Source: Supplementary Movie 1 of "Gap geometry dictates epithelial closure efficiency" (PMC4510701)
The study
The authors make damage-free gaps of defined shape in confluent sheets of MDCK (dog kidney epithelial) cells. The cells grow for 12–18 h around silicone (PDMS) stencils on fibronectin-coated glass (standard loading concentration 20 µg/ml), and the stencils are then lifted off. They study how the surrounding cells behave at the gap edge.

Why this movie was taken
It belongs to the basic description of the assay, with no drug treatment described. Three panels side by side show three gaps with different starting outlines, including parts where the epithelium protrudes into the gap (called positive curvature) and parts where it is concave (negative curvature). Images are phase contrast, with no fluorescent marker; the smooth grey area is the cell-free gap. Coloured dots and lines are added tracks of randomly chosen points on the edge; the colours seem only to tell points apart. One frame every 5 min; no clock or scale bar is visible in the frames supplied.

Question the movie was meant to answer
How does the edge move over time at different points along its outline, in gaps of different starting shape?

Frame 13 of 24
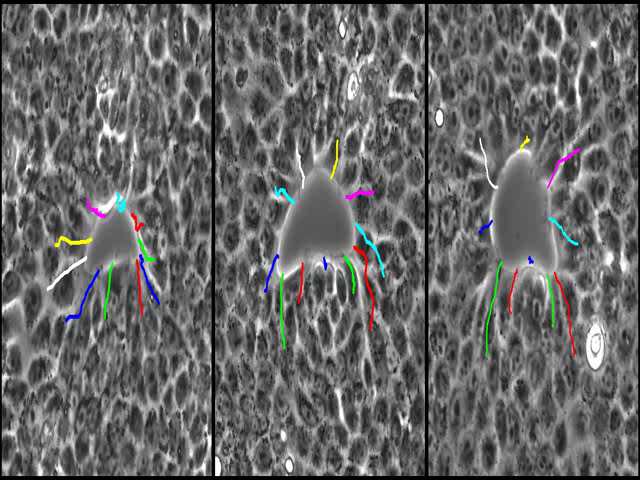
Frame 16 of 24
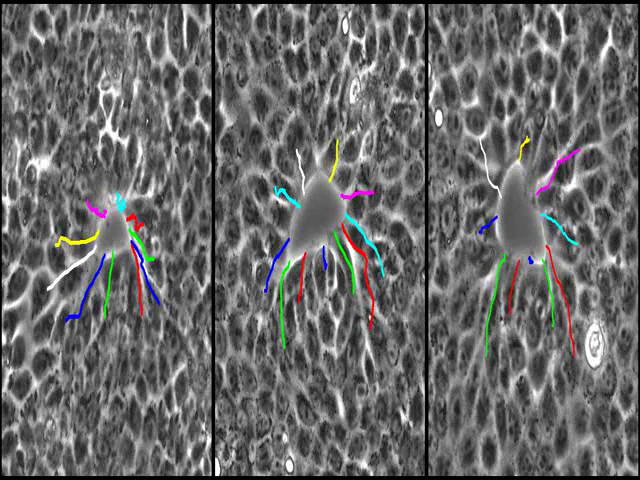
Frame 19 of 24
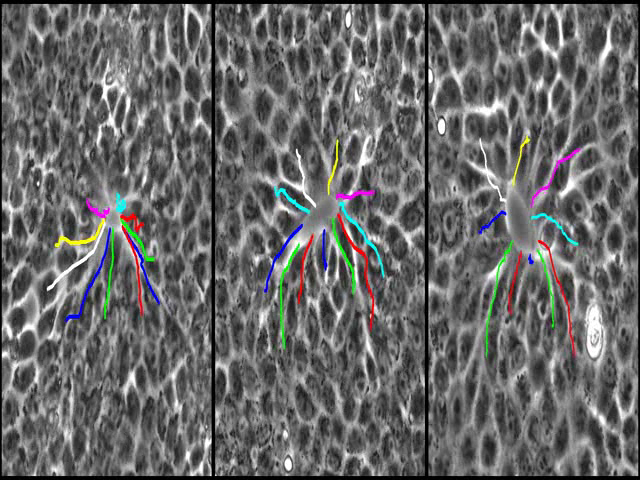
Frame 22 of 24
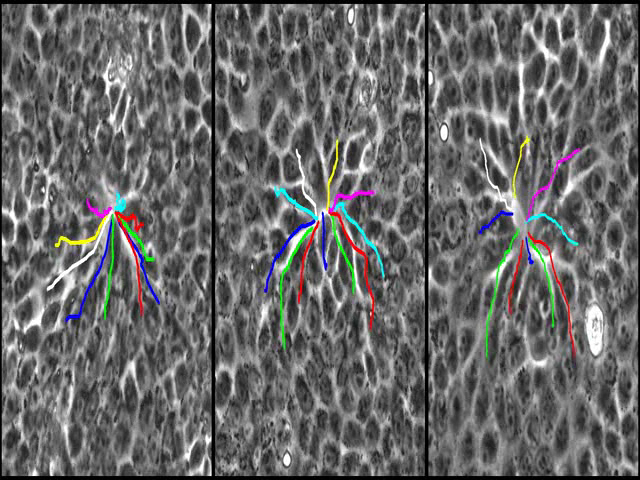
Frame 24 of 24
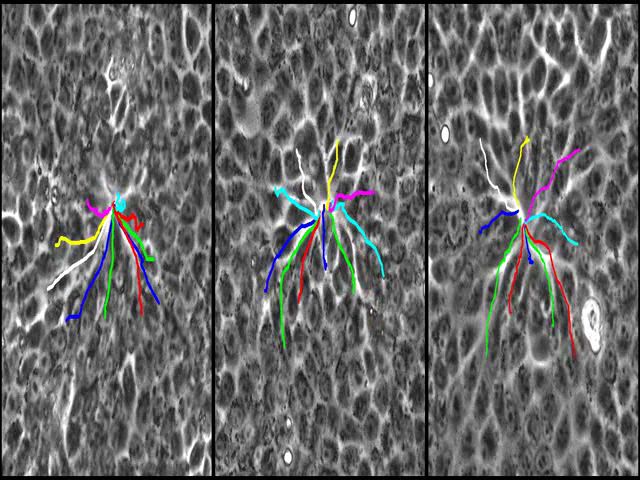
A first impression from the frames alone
A transverse phase-bright line forms across several cells behind the edge during late closure. Seen: near frames 16-18 one cell or small cell group above the gap gains a strongly bright, box-like outline. By frames 19-21 this has become a nearly straight bright line across several cell widths, roughly perpendicular to the direction of pull. Bright borders running toward the gap also become prominent in frames 21-23. A bright arc appears below the gap at about frames 20-22. The notes do not explain these structures. Inference: junctions several rows back may be opening, thinning beside thick borders or buckling as pull peaks, so the sheet may be strained to its limit away from the edge. A rounded or dividing cell at the start, or a focus effect, could also contribute.

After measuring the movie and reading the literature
Bright line behind gap completed by cell division
The bright line that appears several cells behind the closing gap becomes continuous when one cell divides and the new border between its two daughters joins bright borders already there on either side, so it gives no evidence that the sheet is strained to its limit.

As a rectangular gap in an MDCK sheet closes, a bright line about three cells long appears behind its upper end. The first reader saw it correctly, but the proposed meaning, a sheet strained to its limit, is not supported. The decisive tests (junction and nuclear markers, z-stacks, a laser cut, a gap-free sheet) cannot be run on this movie.

The line does not grow steadily with pull. Its left part is bright by frame 16 and its right part moderately so. The middle is dark (grey level 113) at frame 18 and the brightest part (249) at frame 19. There, a cell with a clear nucleus at frames 12-13 loses the nucleus, becomes smooth and dark, lengthens, and at frame 19 is two cells with the bright line between them. That is mitosis and cytokinesis. The new border joins bright borders on both sides into one straight line, which bends within a few frames.

Both companion structures checked have the same origin: the arc below separates two daughters at frame 20, and the border at x 521 follows a metaphase-like bar and a split bar. So 3 of 3 late structures are completed by a division. A search for sudden lasting brightening ranked them 5th, 1st and 2nd of 214; by eye 11 of the top 13 events are divisions, 2 of them less clear, and some finish as early as frames 6 and 9.

Several results limit this. The left part of the line brightened between two cells that did not divide, so the line as a whole is not one daughter border, and a part played by strain there is not excluded. Lower-ranked events are mostly not divisions. In other movies only 3 of 28 hits viewed look like divisions, most of the rest being moving gap edges, and no second straight line was found. The sheet does stretch: one pair of nuclei across the left part moved 19% apart by frame 18 and 28% by frame 24, though with no jump when the line formed. Rising halo contrast and a 2.2-fold sideways squeeze exaggerate late borders.

Why a daughter border is so bright is untested; a halo between tall, domed cells is likely. Scoring was by one unblinded eye.

The paper does not discuss the line, though Fig. 1b at 90 min shows a bright line, unlabelled. Divisions in MDCK sheets are routinely read from phase contrast and stretch-induced division is known. Whether gap closure triggers divisions is untested. The finding is ordinary.

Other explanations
(1) Strain opens or thins junctions: about 5% as main cause of the sudden event; a contribution to the left part, which brightened without a division, is not excluded. FOR: two tracked nuclei on either side of the left part moved apart from 32 to 38 px between frames 12 and 18 (about 19%, roughly 13 to 16 um) and to 41 px by frame 24 (28% in all); the line's middle seam and the arc lie across the pull. AGAINST: separation was 38 px at both frames 18 and 19, no jump when the line formed (one pair, whole-pixel tracking, not across the dividing cell itself). Similar division seams appear at frames 6 and 9, well before late closure. The x 521 seam runs along the pull, not across it. Bare gap is mid-grey (94-95) while the line reaches 249, but halo could hide a narrow opening, so this is weak. (2) Fold, buckle or supracellular actin band: about 3%. Does not explain one nucleated cell becoming two there; could not be seen directly. (3) Focus change or display artefact: about 2%. The contrast rise is real but gradual, whereas the seams are local and appear at three different frames (19, 20, 21). (4) Division timing or direction caused by stretch: a separate, untested claim that could hold on top of division.

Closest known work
Nearest, passages opened: PMC13691091, phase-contrast movies of confluent MDCK on a BioStation IM-Q every 5 min, with cytokinesis events and directions marked by hand (e.g. 681 divisions before 5 h). Same: divisions in MDCK sheets read from phase contrast. Different: studies direction versus stress; the passages I read describe no bright seams behind a closing gap. PMC6381790, passages opened: stretch raises division rate in Xenopus tissue (6.47% vs 3.22% of cells per hour) and reorients divisions. Different: imposed stretch, other tissue, no gap. PMC12571905, not opened (search abstract): states that stretch promotes division through Piezo1. PMC3994776, not opened: rows further back must contribute to wound repair. Left as new: only that a division seam can line up with bright borders into a line that looks like a strain feature, a caution for reading such movies.

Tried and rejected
Junction opening: separation of nuclei across the left part showed no jump when the line appeared. Spliced or shifted frames: no step. FN 20 panels of Movies 8 and 9 as repeats: same recording. Whole line as one daughter seam: rejected, since the left part brightened earlier beside non-dividing cells. Brightening search as a division counter: rejected; lower-ranked hits are mostly other things, and in other movies it mostly caught gap edges. Division rate against distance or time from closure: not measured, too few events and no gap-free sheet. PMC5334365, guessed from memory as the Piezo1 paper, was not in the open collection.

